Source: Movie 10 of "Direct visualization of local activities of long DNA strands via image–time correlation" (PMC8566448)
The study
The authors film purified bacteriophage T4 DNA (166 kbp, contour length 57 µm) in propanol–water with the antagonistic salt PPh4Cl (hydrophobic cation, hydrophilic anion). They compute pixel-by-pixel intensity correlations over time from the movies to quantify how the DNA behaves. No cells are present.

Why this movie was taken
It is a crop from the top-left of recording Data No. 9, chosen to follow a single T4 DNA strand at low salt (1 mM PPh4Cl). DNA is labelled with the fluorescent dye YOYO-1 and imaged by fluorescence video microscopy (100x oil objective, about 25 °C). The camera was black and white; colour was added afterwards: green is high fluorescence (DNA), blue is non-fluorescent background. Single panel, 220 x 220 pixels. The recording rate was about 30 frames per second; the file seems to repeat frames, so playback timing is uncertain. No clock or scale bar.

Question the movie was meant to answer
What do the shape and position of a single long DNA strand do over several seconds in low salt?

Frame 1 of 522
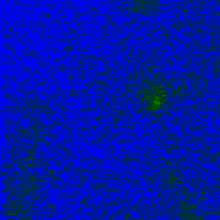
The system is one naked molecule, a T4 phage genome of 166 kbp, in propanol–water with 1 mM PPh4Cl. Its negatively charged phosphates repel one another and stiffen the double helix locally, but at 57 µm the chain is far longer than the roughly 50 nm over which DNA stays straight, so thermal collisions with solvent should fold it into a loose, ever-changing coil a few micrometres across. YOYO-1 slips between base pairs and fluoresces strongly when bound, so its signal reports roughly how much DNA lies along each line of sight. The hydrophobic PPh4 cation can screen the phosphates and may associate with the helix, while propanol lowers the dielectric constant and strengthens ion pairing; in other DNA work, such conditions can favour compaction. The movie asks whether, at low salt, the strand keeps fluctuating and wandering as a coil.

At this moment the strand is a diffuse patch with a brighter core off-centre and a fainter halo on one side, which suggests uneven segment density in a loose coil rather than a tight globule. Defocus could also spread the signal, and one frame cannot show motion. The weak patches near the field's edges are probably other DNA molecules out of focus.

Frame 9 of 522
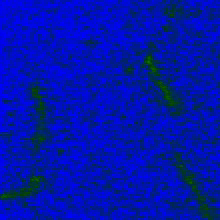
The DNA is now resolved as elongated, flexible strands. The molecule right of centre went from a hazy patch to a narrow, slightly bent line with brighter stretches along it, probably where the chain is locally folded and more YOYO-1-stained DNA overlaps. This corrects the first note: its rounded "loose coil" was probably largely blur or a chain running through the focal depth.

Three separate signals stayed diffuse, then sharpened almost together within a couple of frames. Independent molecules would not be expected to uncoil by chance in unison, so a focus change is the likeliest cause. Solvent flow could also stretch and align them: the two right-hand strands are roughly parallel, but the left one bends sharply, which argues against uniform alignment.

That left strand was one continuous, bent line a frame before, and now a dim gap separates its upper part from the bend. Its total YOYO-1 signal is the same in both frames, so DNA has not simply dropped out of focus; the link has either become too thin to see or has parted. Breakage, or separation of two neighbouring molecules, could do this. Nothing here looks like a compact globule.

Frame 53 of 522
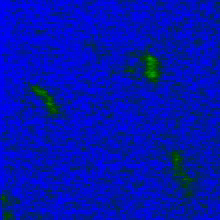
The left DNA strand parts and its two portions recoil in opposite directions, each toward its own hold. The gap widens within a few frames: the upper part draws up to its nearly fixed upper end, the lower part draws back to a fixed point at the field's edge, and their summed YOYO-1 signal stays about the same. This is what a chain held at both ends should do when it breaks, its stored tension being released as entropic recoil; two molecules that had only been touching could look similar.

The other strands also behave like tethered elastic chains, keeping the upper end nearly fixed while the rest swings and stretches. That end is probably stuck to the glass, though the attachment itself is not visible. The strand right of centre lengthens and shortens repeatedly, then draws up into a short, thick, brighter body, as expected when the same stained DNA occupies less area. The lower-right strand first runs out of the field, then pulls back in about four frames to roughly half that visible length or less, and does not reach the edge again here. A second hold may have let go, or an outer piece may have been lost out of view.

The strands lie mostly toward the same side of their fixed ends, so weak flow probably biases them.

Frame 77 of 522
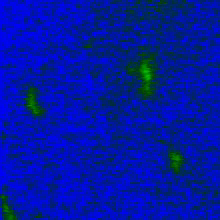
The lower-right DNA loses part of its chain. It swings briefly to the opposite side of its anchor, leans outward, and then a dimmer piece pulls away downstream, blurs and fades over a few frames, while the rest stays at the anchor as a short, compact body. The YOYO-1 signal left at the anchor falls by roughly 40% and does not recover, whereas that of the left strand stays steady, so bleaching or focus alone would not explain it. The tethered chain has probably broken; departure of a second molecule that had been lying over it would look the same.

The molecule right of centre stays flexible and uncondensed. It re-extends from its short, thick body, folds into a broad clump, stretches out again with a faint tail, shortens, and then lengthens once more. This reversibility fits thermal forces and weak drag working against the chain's entropic elasticity; DNA held by strong self-attraction would probably stay compact.

The strands fluctuate independently but still hang to the same general side, so a weak flow bias remains plausible. The piece at the lower-left edge keeps its own end in place, as either half of a chain once held at both ends would. The haze growing near the top is probably out-of-focus DNA.

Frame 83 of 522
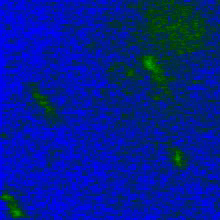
The tethered strands are being drawn out again on one side of their fixed ends, and a free body drifting past now gives more direct support for weak flow. A broad, blurred YOYO-1 signal enters from the top and advances steadily in roughly the direction the strands lean. It is probably unattached DNA well out of focus, carried by the solvent, though diffusion of one object cannot be excluded.

The molecule right of centre first bunches into a wide clump, then straightens, and its brightness shifts toward the anchored end, leaving a faint tail. Folded DNA may be held near the anchor while a thin part of the chain is pulled out, or the tail may be leaving focus. Tension therefore does not alone set where the clump sits, as my earlier free-end explanation implied.

The left strand shortens briefly, then lengthens and dims as its DNA spreads out. The lower-right one stays short, so the chains still fluctuate individually.

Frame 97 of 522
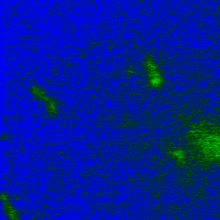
The solvent is almost certainly flowing past the tethered DNA. The free, blurred body travels steadily from above the right-of-centre strand, past it, to the right edge, in roughly the direction the strands lean. Such directed travel makes diffusion alone an unlikely explanation. It brightens and tightens as it goes, probably because this DNA nears focus, though it may also contract. It passes without visibly sticking to the strand or dragging it along, so the two probably lie at different depths.

That strand keeps its anchor while the bright stretch moves from near the anchor to the free end, where it persists as the faint outer tail disappears. The loosely held end has probably folded back while drag keeps the rest extended; this again fits tension falling toward the free end, and the earlier bright anchor was a passing fluctuation.

The left strand straightens, then bends midway, so thermal bending still competes with the weak drag. The lower-right molecule stays short and mostly compact, but its outline changes, so a stable globule is not established.

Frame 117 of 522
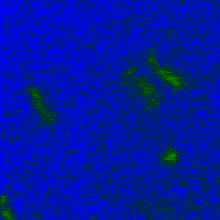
A second free DNA molecule now drifts through, which strengthens the case for solvent flow. As the first leaves at the right edge, another enters from the top and descends past the right-of-centre strand. It changes from a hazy patch into a patchy, elongated body, probably as it nears focus, although shear may also stretch it. Its trailing end overlaps a faint spot that was already there, perhaps a stuck DNA fragment; whether it catches there is unclear.

The right-of-centre strand swings outward with its free end still densely folded, then arches. The bright end disperses into a faint tail, the strand draws up short, and then it re-extends. That folded end was therefore temporary, either unfolding or moving out of focus. The left strand separately shortens, bends and lengthens.

The lower-right molecule briefly puts out an extension, then retracts, so it is not a rigid, condensed globule. Its YOYO-1 signal stays near 60% of its value before the outer piece left, so a shorter chain probably accounts for much of its usual shortness.

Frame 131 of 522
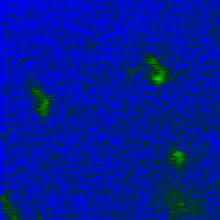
The free DNA molecule carries on downstream without being captured, so solvent flow is moving DNA past chains that stay anchored. It leaves the right-of-centre strand, reaches the lower-right molecule, can't be told apart from it for a few frames, and then appears below it and drifts toward the bottom edge. The lower-right molecule is left about as compact as before, so the two probably passed at different depths, without lasting attraction. The faint spot beside the right-of-centre strand stays behind, which settles the earlier doubt: the free molecule did not remain caught there.

The right-of-centre strand swings to a steeper angle, straightens, then curls back on itself and shortens into a dense free end, where its YOYO-1 signal is strongest. This again fits low tension at the free end, where thermal motion can fold the chain. The left strand bunches up, re-extends, hooks and shortens again, while the lower-left one lengthens, so each chain still fluctuates separately.

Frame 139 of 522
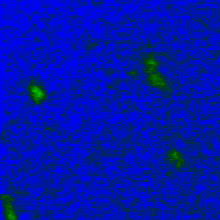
The lower-right molecule opens up again, so the part that stayed at the anchor is still a flexible tethered chain and not a condensed globule. It spreads sideways, draws out into a slanting rod, then swings downstream about its upper end and finishes dimmer and hooked. The rod is far shorter than the one it formed at the start, as expected if it now holds less DNA; extra contacts with the glass could shorten it further.

The left and right-of-centre strands change in opposite senses. The left one straightens and dims, then recoils over a few frames into a compact, brighter body at its anchor, as expected if the same YOYO-1-stained DNA is packed into less area. Meanwhile the right-of-centre strand lengthens, and its dense free end loosens into two patches joined by a narrower stretch with a faint tip. A shared change in flow or focus would not easily produce both, so independent thermal folding and unfolding is the likelier cause.

The free molecule fades out at the bottom edge, carried out of view or out of focus, while the tethered strands remain.

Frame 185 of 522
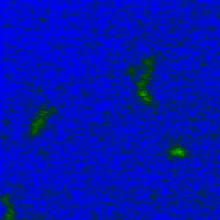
The left DNA molecule has lost its hold on its upper attachment, the first release of a tethered strand in this movie. It opens from its compact state and stretches downstream with its upper end still in place, then abruptly leaves that spot and gathers into a rounder, brighter body near where its free end had been. This fits a weak contact with the glass giving way under drag and thermal tugging, after which the unloaded chain recoils entropically. A break is less likely, since no DNA is visible at the old anchor.

The molecule then re-extends into a slanted rod, so the recoil was not condensation. It is not swept onward, so it may be held at a second contact, or the flow near it may be weak.

The right-of-centre strand straightens and stays extended, then swings across its anchor with a bend near its dense free end. Slackening flow could explain this, but so could Brownian motion. The lower-right molecule opens briefly and compacts again.

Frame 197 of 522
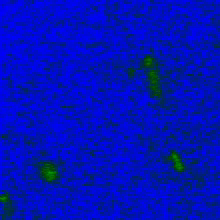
The left DNA molecule is now fully free and is carried downstream, so the second contact suggested in the last note was at most brief. Its slanted rod gathers into a compact, brighter body, then travels steadily toward the bottom of the field, roughly parallel to the lean of the tethered strands. This sustained, one-way movement fits solvent flow better than diffusion, and weakens the idea that the flow had slackened.

Without an anchor the chain moves with the solvent, so little drag stretches it and entropy favours a coil. It still changes outline and brightness as it goes, ending broader and dimmer, so it is probably a fluctuating coil rather than a rigid globule; changes in focus may contribute.

The right-of-centre strand swings back downstream and straightens about its anchor, finishing with a bright spot there and a faint tail. The lower-right molecule turns from a sideways clump into a short downstream rod. Both stay put in the flow that removes their neighbour, strengthening the case for tethering.

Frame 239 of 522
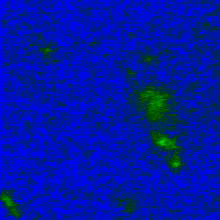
The right-of-centre strand loses its hold, the second tethered DNA to come free, and probably by breaking. It shortens, re-extends, then recoils into a compact body away from its anchor, as an unloaded chain should. A faint YOYO-1 spot stays at the anchor, unlike at the left strand's release, so a short stuck piece may have been left behind. In other work, light-excited YOYO-1 can cut DNA; a separate adsorbed fragment could also explain the spot.

The freed body drifts downstream, spreads sideways and ends beside the lower-right molecule. The two remain distinguishable, so joining is not shown. The released left molecule has left the field.

A large, blurred DNA molecule enters from the top and passes over the old anchor, covering about twice the distance of the freed strand in the same time. Solvent moves more slowly near a wall, so the freed strand is probably still close to the glass. The lower-left tethered strand stretches into a downstream rod, consistent with continuing flow.

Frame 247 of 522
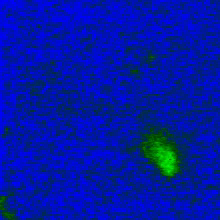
Three DNA molecules crowd together along the flow path, and their signals end as one bright, elongated body. The freed strand first closes up on the lower-right molecule until the two can't be told apart. The larger, blurred molecule then advances downstream and overlaps them. The brightest part forms about where the lower-right molecule already sat, so its anchor has probably held while the flow brought the others over it.

Overlap alone would add up the YOYO-1 signal from chains at different depths, as in the earlier pass. Entanglement or attraction between helices, perhaps helped by PPh4 cations, is possible, but only whether they separate again will tell. The dark dot briefly inside the brightest body is probably display overflow rather than the hole of a DNA toroid.

At the right-of-centre strand's old anchor, the faint spot and its neighbour stay put, fitting fragments stuck to the glass. The lower-left strand shortens, then curls and dims, so its chain still fluctuates separately.

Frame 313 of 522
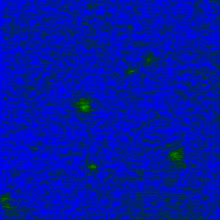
The crowded DNA molecules part, so the bright elongated body was mostly overlap and not lasting aggregation. The large, blurred molecule moves on to the bottom edge and out of view, while the lower-right molecule is left compact at its old position, its anchor intact. The freed strand is no longer distinguishable. It was probably carried off with or beneath the large molecule, so brief entanglement between those two can't be excluded, but a stable bundle with the tethered chain can.

The lower-right molecule then extends into a slanted rod, bunches up and re-extends a short tail, still behaving as a flexible tethered chain. The lower-left strand shortens, nearly fades and returns as a small curl.

A small YOYO-1 spot appears between these two molecules and stays put, flickering, probably a short DNA fragment newly stuck to the glass. Another free molecule seems to enter from the top and move downstream, ending compact and brighter. Its sideways swerve could be Brownian motion on top of flow, or two different molecules.

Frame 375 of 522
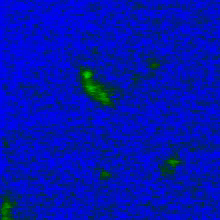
A new free T4 DNA chain arrives densely packed, unfolds, and then seems to catch by one end. It enters at the top edge as one of the densest bodies yet seen; the dark dot at its centre is probably display overflow, not a toroid's hole. It shows a brief slanted rod while drifting, then spreads into a loose patch, a broad arch, a V and a bent rod. Its total YOYO-1 signal does not fall as it opens, so the dense state was reversible folding. That signal is about three times the left strand's, so it probably contains more DNA.

Its trailing end stops moving about when the arch has formed, while the rest still swings downstream. Drag against this new hold should help stretch the chain, but the spreading began a few frames earlier, so Brownian unfolding, perhaps with shear near the glass, must also contribute.

Before this, the earlier compact molecule blurred and faded within about four frames, probably by leaving focus, and a separate diffuse molecule drifted through on the lower-left side. The lower-right chain keeps folding and reopening, and the lower-left one dims, then lengthens. The stuck spots shift together, probably specimen drift. The small spot between those chains moves somewhat farther sideways, so it may be loosely tethered.

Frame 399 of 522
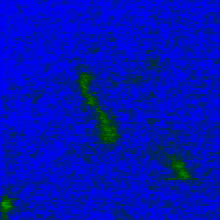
The newcomer is firmly caught: the end that had stopped still holds its place while the rest of the chain is drawn downstream, the first capture seen here. The contact with the glass is not itself visible. Over the interval the chain lengthens by about 60%. Its YOYO-1 signal first gathers at the free end, where tension is lowest and folds can persist, then spreads and dims as that end opens under drag. The chain finishes as a thin middle between two thicker ends, so some DNA probably remains folded near the anchor too; defocus may contribute to the dimming.

A faint, diffuse molecule meanwhile drifts from beside the stuck spots toward the lower-right chain, probably free DNA out of focus, and overlaps it in the last few frames. The total signal there roughly triples, so DNA has arrived from outside. The lower-right chain's final downstream rod is therefore seen through this overlap and may not be its own extension alone.

The small spot leaves its place, wanders downstream and fades near the bottom edge, so its hold was only temporary, probably a short fragment releasing. The lower-left chain curls and tightens again.

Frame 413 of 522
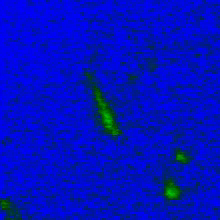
A free DNA molecule passes over the lower-right chain and moves on, so what looks like one molecule dividing is two parting. Their overlap first makes a round body, then a bent one with a sideways arm, and a clear gap opens and widens as the free molecule drifts downstream. It was already approaching as a diffuse haze, and it tightens here, probably by coming into focus near the glass. The part that stays at the anchor keeps the YOYO-1 signal the lower-right chain had before the meeting, and the departing body carries about twice as much again. The tethered chain has therefore lost little or no DNA, and neither breakage nor an old entangled partner is needed.

The departing molecule moves only slowly at first, staying close below the anchored chain for several frames. Slower solvent near the glass could explain this; a brief entanglement is possible, but it did not last.

The captured strand keeps its upper hold while its free end folds into a bright, curled clump, then opens into a straight rod. The lower-left chain extends, then shortens and dims, so both remain flexible.

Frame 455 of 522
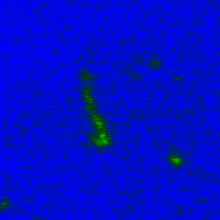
The captured strand holds firmly at its upper end while thermal bending works along its whole length against weak drag. Its free half kinks, swings across to the other side, straightens into a rod roughly a fifth longer than at the start, folds back into a hook, then reopens. It ends shorter, with its YOYO-1 signal strongest in a clump at the free end. Folding returns repeatedly to the outer end, as expected where tension is lowest, and each fold reopens, so there is no sign of lasting condensation.

The free molecule that had overlapped the lower-right chain drifts to the bottom edge and out of view early, without pulling the chain along. The chain turns, flickers and briefly lengthens about its anchor, with nearly the same total signal and usual length as before they met. The encounter therefore left it unchanged, which argues against lasting attraction between the two helices and against breakage of the tethered one.

The lower-left chain extends briefly, then stays mostly short and dim.

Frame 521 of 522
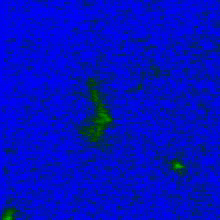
The captured strand ends the movie still held at its upper end and still folding and reopening, so this DNA remains a flexible, uncondensed chain. Its clump first loosens into a straighter, dimmer body. The strand then swings across its anchor while its free end gathers into a round, bright ball, recalling in part the dense state in which the whole molecule arrived. That ball could hint at brief self-attraction, perhaps helped by PPh4 cations, but it is next replaced by a rod with two bright patches, so it was reversible and probably a thermal fold in the low-tension end. The strand swings back and finally kinks, its outer part doubling over into a dim, broad patch that may lie partly out of focus.

The lower-right chain stays short, as it has since it lost its outer piece early in the movie. It, the stuck spots and the captured strand's anchor shift together at the end, probably specimen drift. The lower-left chain lengthens, dims and brightens again at the field's edge.

Over this recording, then, Brownian bending reshapes each strand, while flow and the hold or failure of its tether, or of the chain itself, largely set its position.

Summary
T4 DNA is a long charged polymer: thermal collisions bend and fold it, weak flow drags it, and any hold on the glass lets that drag stretch it. The first frame is blurred; by frame 9 several elongated strands are resolved. The left one then parts, and its two portions recoil to separate holds. Through frame 185 the strands swing, lengthen and recoil about nearly fixed upper ends while free DNA drifts past, so they are probably tethered in flowing solvent. The lower-right strand pulls back sharply near frame 40, and around frame 72 it loses about 40% of its YOYO-1 signal as a piece drifts off. The left strand releases near frame 176 and is carried away. The right-of-centre strand detaches at 216, leaving a faint spot. Three molecules overlap at 247 and part by 256. A newcomer enters densely packed near 345, unfolds near 361, is held by one end from about 366, and keeps reshaping to frame 521. A free molecule crosses the lower-right chain at about 397–405 and moves on. Lasting condensation is not evident. Every decoded frame differs, so at 30 frames per second the file would last about 17 s, if that rate applies.

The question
At 1 mM PPh4Cl, strands stay flexible: they stretch, kink, fold and reopen, with compact states that reverse (frames 53–77, 139, 346–365 and 455–521). A strand's position depends on its hold: tethered strands pivot in place, whereas released ones travel downstream (185–197 and 216–239). The movie answers the shape question fairly clearly but the position question only partly. Flow, sticking, chain loss and specimen drift obscure free diffusion, and no unaltered strand can be followed in full view from start to finish; the later central strand is a different molecule from the early ones. Without a high-salt comparison, the movie cannot show that low salt causes this behaviour.

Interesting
First, the newcomer is caught by one end just after it unfolds (361–366), and other strands also pivot about one end. Duplex ends, or the phage genome's exposed bases, may bind glass preferentially. I am fairly confident of tethering, but unsure that true ends bind. End-labelled DNA on passivated versus bare glass would test this.

Second, tethered DNA probably breaks: the left strand parts with its total signal conserved and both portions recoiling (8–13), the lower-right one sheds a piece (about 72), and the right-of-centre one leaves a spot (216). Intercalating dyes often cause light-induced breakage (PMC6868158), but overlapping molecules parting could look the same. The apparent division near frame 404 is not such a case, because a free molecule had just arrived and the chain's signal was unchanged afterwards. Confidence is moderate. Varying light dose and oxygen scavenger would help.

Third, dense states recur and reopen, including the whole newcomer before it was held and clumps at free ends later. Low tension is the likely cause; brief PPh4-assisted attraction is possible, and large extension fluctuations are also known for tethered DNA in shear flow (PMC12377632). I am confident of reversibility, less so of mechanism. Measuring clump lifetimes at controlled flow, with and without PPh4Cl and with NaCl as control, could separate them.

